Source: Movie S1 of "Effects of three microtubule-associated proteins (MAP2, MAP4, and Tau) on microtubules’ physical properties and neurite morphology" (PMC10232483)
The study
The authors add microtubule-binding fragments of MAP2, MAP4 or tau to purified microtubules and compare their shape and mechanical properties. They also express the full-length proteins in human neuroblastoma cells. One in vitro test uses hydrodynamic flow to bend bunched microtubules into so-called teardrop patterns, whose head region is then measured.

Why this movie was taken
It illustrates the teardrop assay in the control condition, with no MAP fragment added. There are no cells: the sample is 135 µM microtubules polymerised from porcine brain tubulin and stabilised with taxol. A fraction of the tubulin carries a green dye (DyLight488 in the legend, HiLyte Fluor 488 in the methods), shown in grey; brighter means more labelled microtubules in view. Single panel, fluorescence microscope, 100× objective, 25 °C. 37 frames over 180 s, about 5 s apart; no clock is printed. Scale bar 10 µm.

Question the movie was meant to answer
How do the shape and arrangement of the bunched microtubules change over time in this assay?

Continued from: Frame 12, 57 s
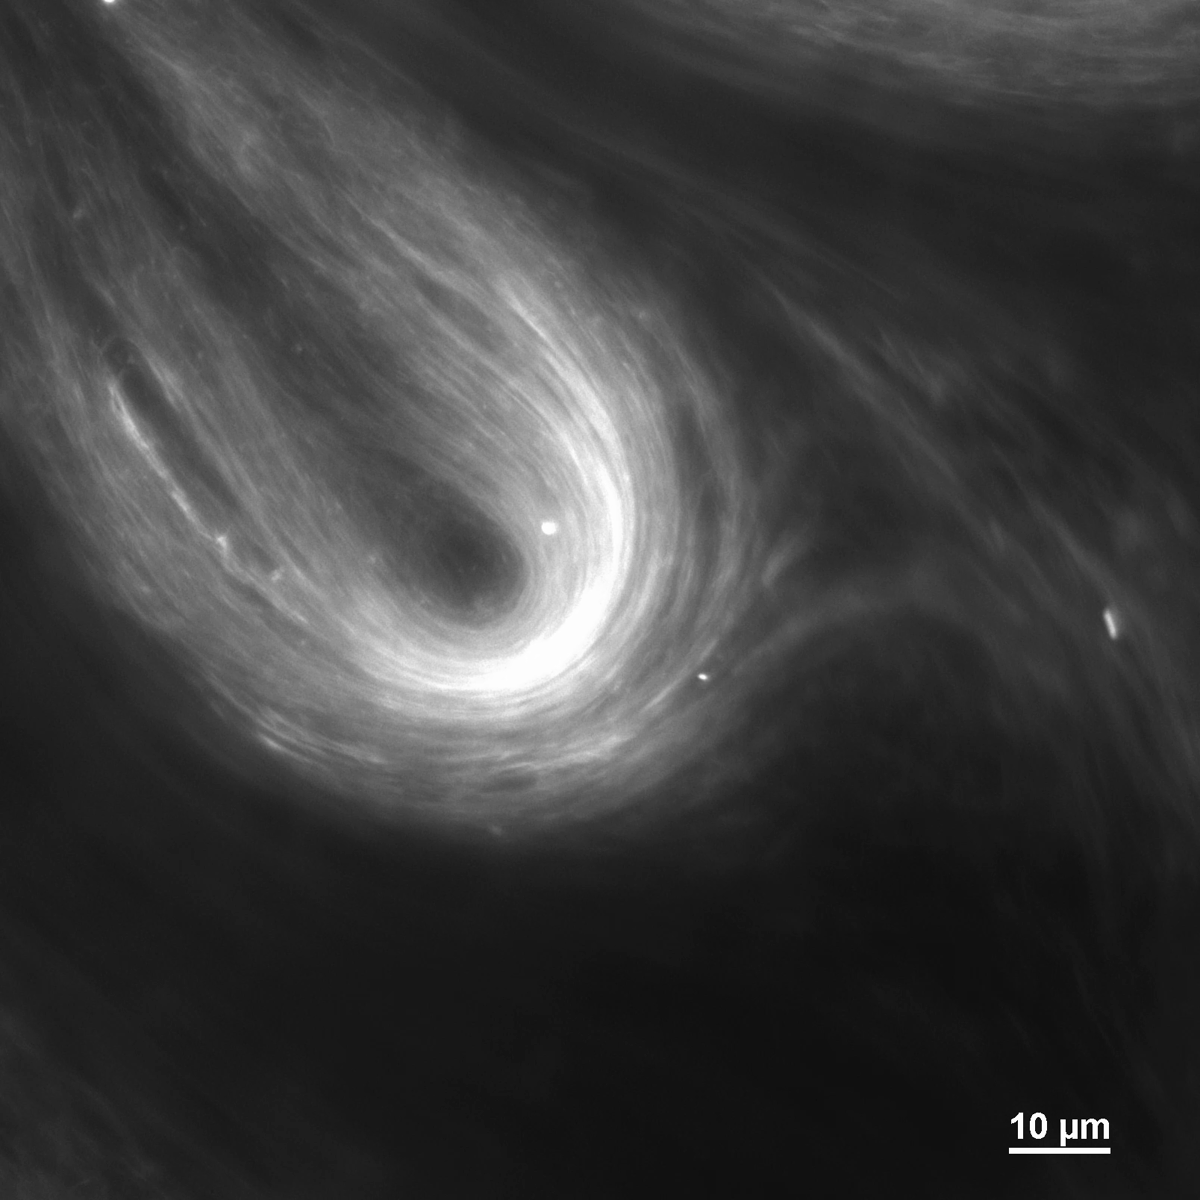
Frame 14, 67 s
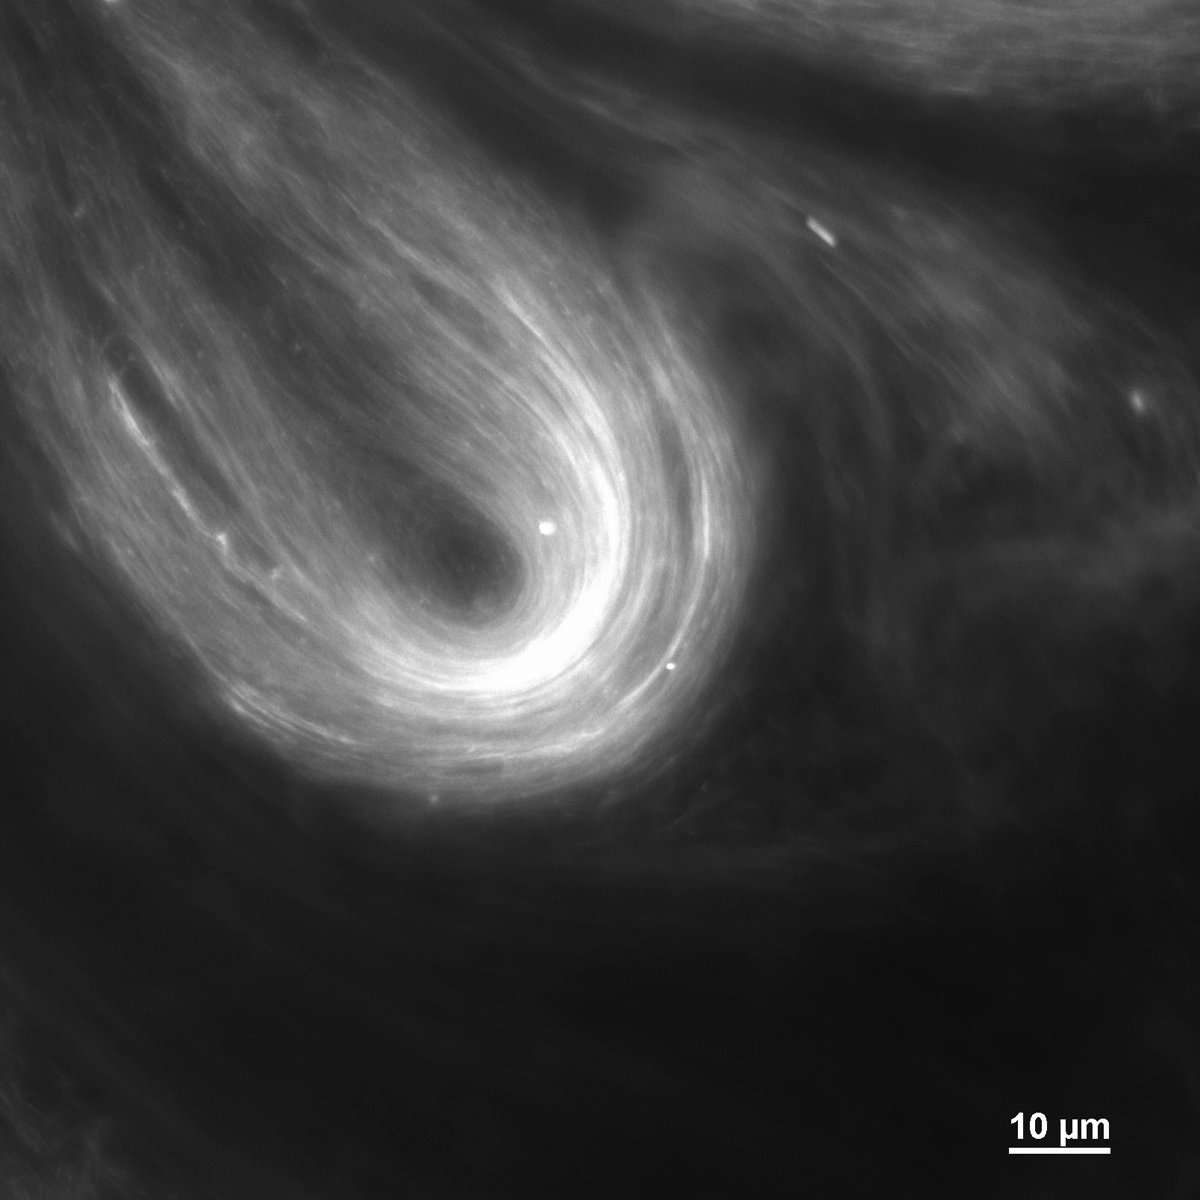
The sheath is compacting around the fold while nearby flow pulls still-loose microtubules tailward. Its leading edge draws in by about 3 µm and its striations become brighter and smoother, probably as flow presses microtubules together and closes some voids. A small aggregate in the sheath moves about 3 µm by 62 s, then under 1 µm more, as if captured; another at the outer rim slips about 7 µm tailward over the interval. The core and its aggregate barely move, so the packed interior resists while weakly held outer layers still slide.

The faint arch noted at 57 s has swept tailward, its crest moving roughly 20 µm by 62 s. An elongated aggregate in the passing stream, if the same one throughout, keeps a similar pace, 4–5 µm/s. Shear between stream and bunch probably drags the strand into this reverse fold, supporting the caught-bundle idea. By 67 s it is diffuse and the gap beside the head has darkened; one limb may have joined the sheath.

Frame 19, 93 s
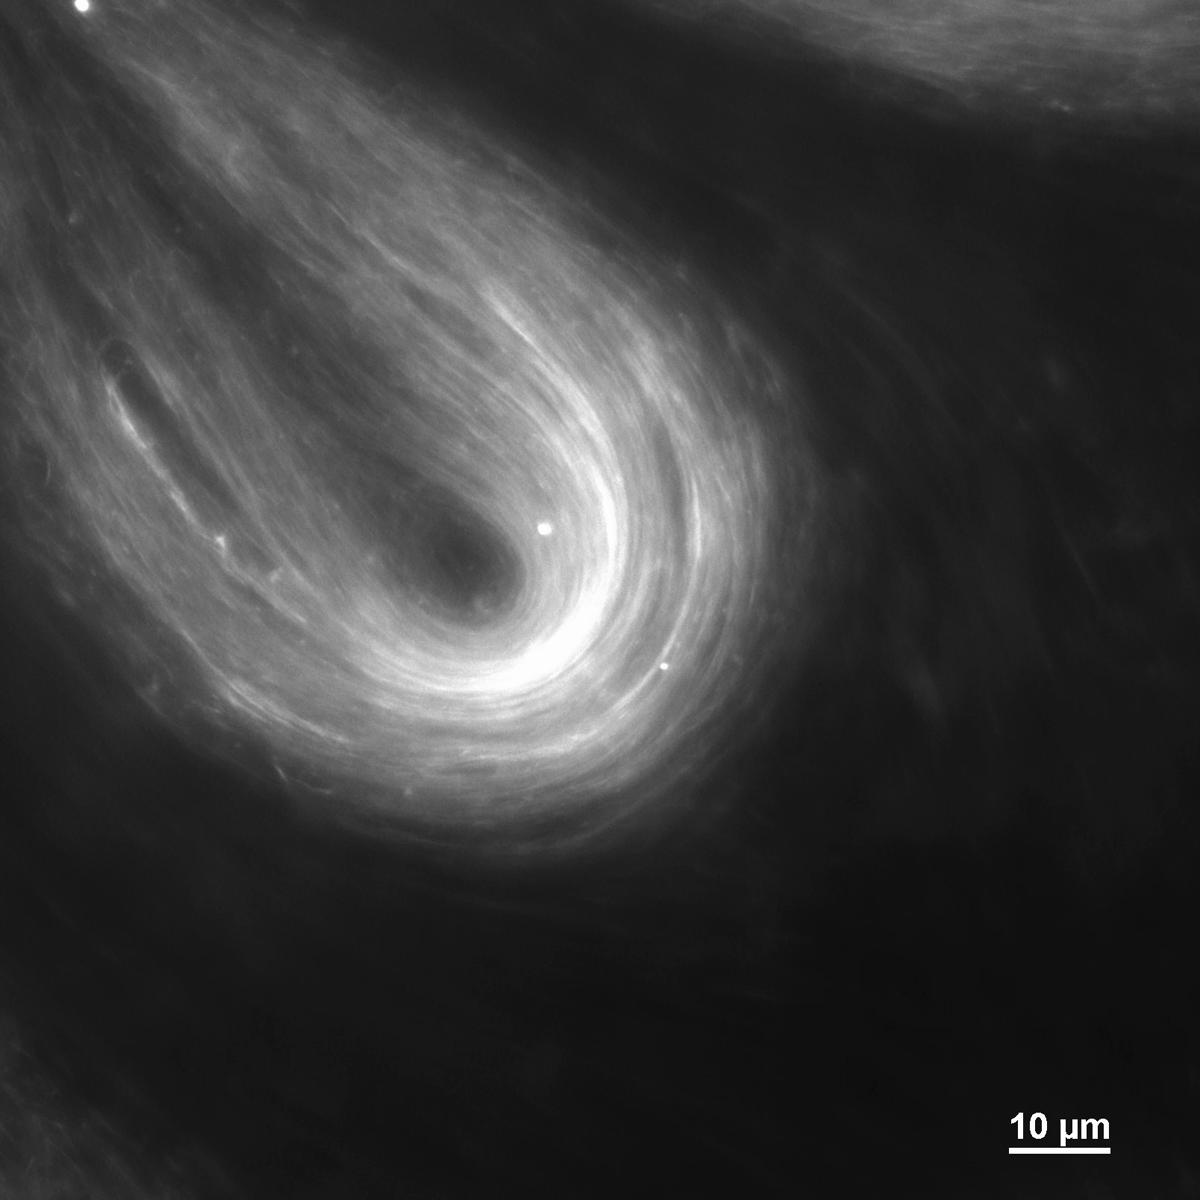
The fold keeps growing from the outside while the supply of loose microtubules thins. The passing stream breaks up into diffuse haze by 77 s and its aggregates leave the view. Flow itself continues: faint, curved striations beyond the head still change from frame to frame at 87 and 93 s. A faint aggregate there keeps exactly the same place throughout while material passes it, so it is probably stuck to the glass and says nothing about the flow.

Meanwhile new layers become visible around the bend and far flank, extending the sheath by about 4–6 µm on the far-flank side and about 2 µm at the apex and near flank. They are dim, uneven and frayed, with short, crooked strands along the near flank. Fewer arrivals and weaker pressing probably leave them less stretched and compacted than those pressed in at 67 s. Since they appear gradually out of haze, microtubules settling into focus could explain part of this growth.

The head's aggregate and the one captured in the sheath shift under 1 µm, and the core and crinkled loop keep their shapes. The packed microtubules show no visible elastic recoil, even without MAPs.

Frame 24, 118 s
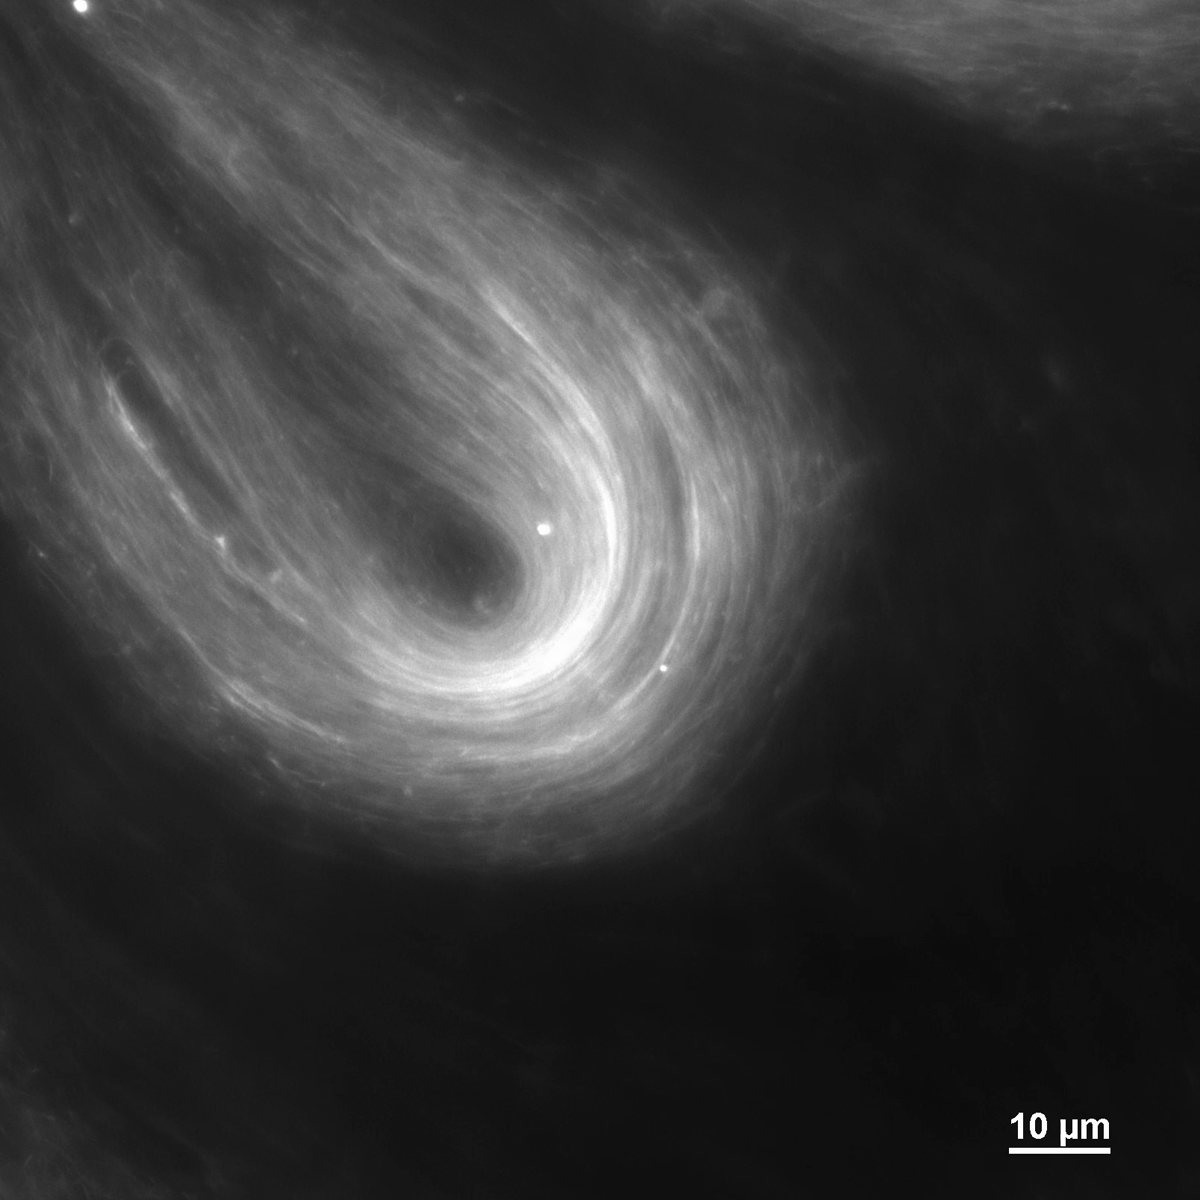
Flow still delivers microtubules to the fold, and the outer sheath is still catching them. Aggregates flash through single frames at 98, 103 and 108 s, one beside the near flank and others ahead of the head, too briefly to follow.

The sheath grows about 2–4 µm on the far-flank side of the bend but only about 1 µm at the apex and near side, probably because supply is uneven, though refocusing could contribute. A small clump on the far flank, first clear at 98 s, slips about 5 µm tailward by 103 s, then barely moves, as expected if neighbouring microtubules trap it. From 108 s, crossing strands appear at the edge on the far-flank side of the bend and form a pointed tuft by 118 s. These microtubules are probably snagged or buckled, not yet drawn into alignment.

The core and both embedded aggregates stay essentially fixed, so growth remains peripheral and the inner bend neither tightens nor relaxes.

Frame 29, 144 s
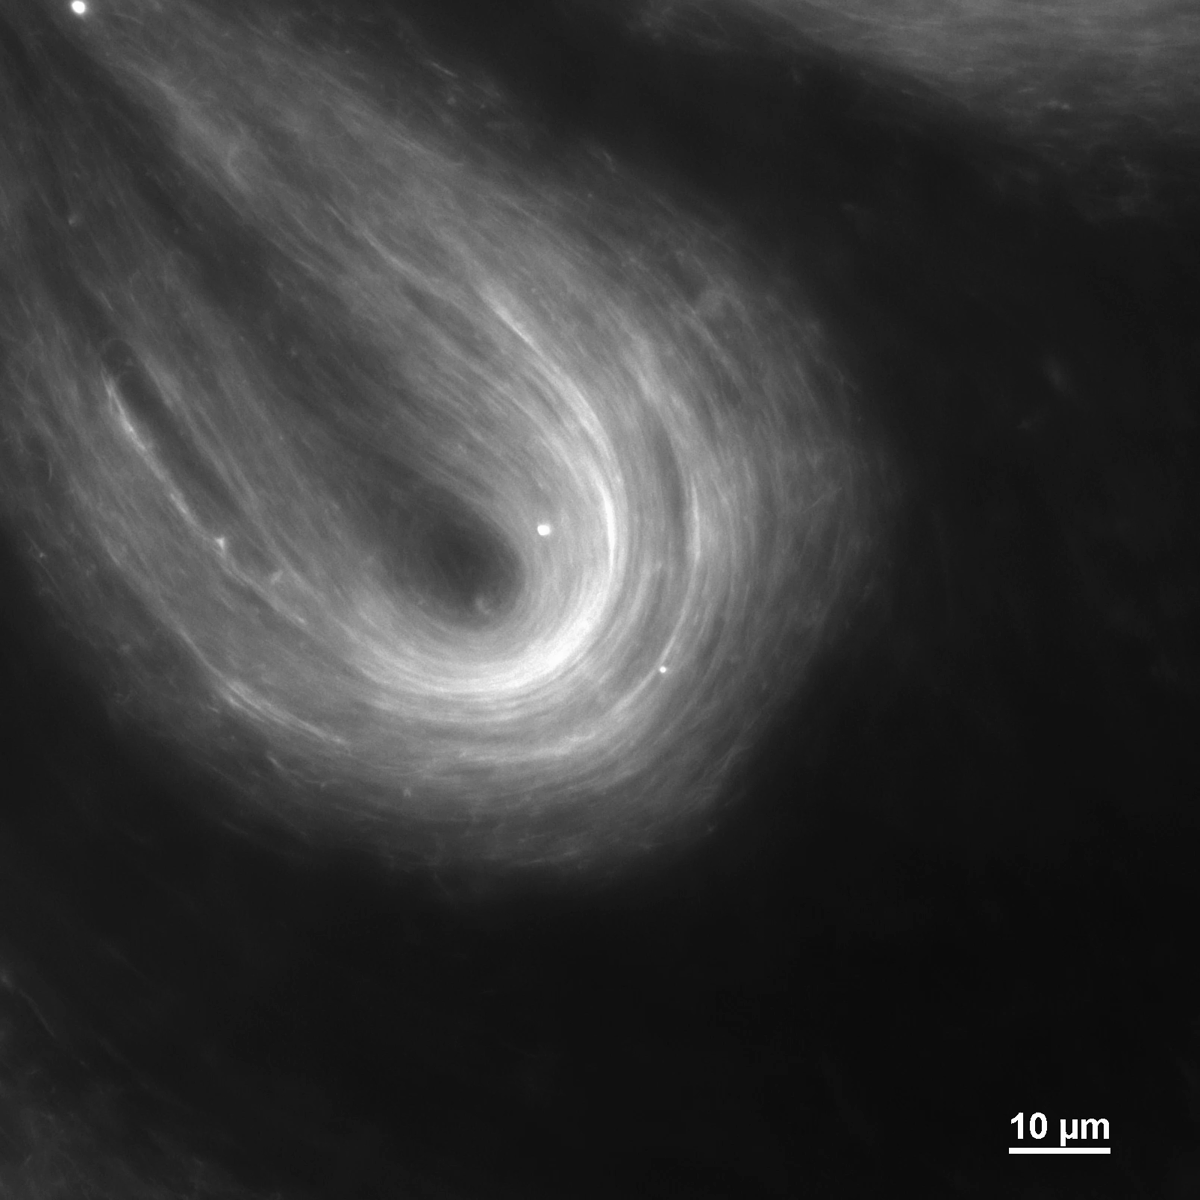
The fold is still capturing loose microtubules, but growth is slowing and the newest layers are beginning to align with the bend. At 123 s faint arcs lie a few micrometres outside the head and its near side; by 129 s they are gone as separate strands and the edge there is better defined, so flow probably pressed them onto the sheath. The pointed tuft on the far-flank side merges into a blunter, rounded edge by about 134 s, as expected if its snagged strands were drawn around or buried by later arrivals. Some crossing strands remain, so alignment is incomplete.

Overall the edge advances roughly 2 µm on that side and about 1 µm or less elsewhere, and short, crooked strands collect along the far flank. Much of the later change is gradual, so settling into focus could contribute.

The core, crinkled loop and both embedded aggregates stay essentially fixed. The packed microtubules thus keep their bend without MAPs, though continuing flow means this is not yet a test of free elastic recoil.

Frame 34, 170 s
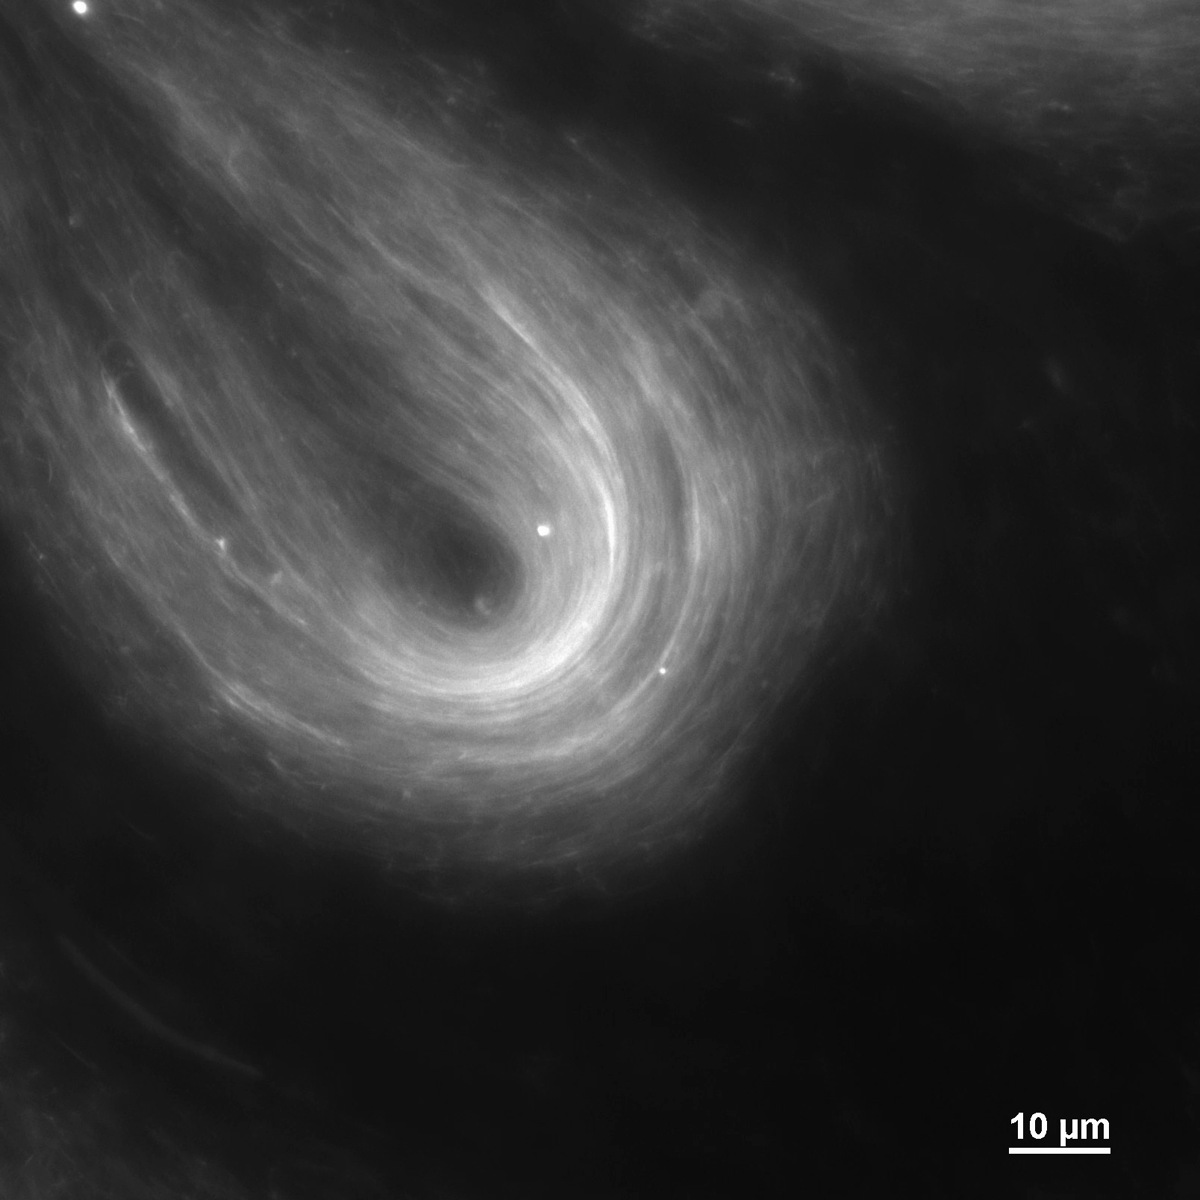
The fold has nearly reached a steady shape: its packed microtubules hold their bend, while at most a trickle of loose material still joins the outside. The sheath gains no more than about 1 µm anywhere, less than over the previous interval, and a few strands on the far-flank side still cross the bend. Probably few microtubules remain within reach, though settling into focus could explain gain this small.

Flow has not stopped. A faint arc lies a few micrometres outside the head at 159 s and is gone by 165 s, either swept on or pressed into the sheath. By 170 s a gently curved strand about 20 µm long, probably a small bundle, appears well outside the near flank, running roughly parallel to it.

The core, crinkled loop and embedded aggregates show no measurable shift, so neither sliding nor elastic recoil is evident without MAPs.

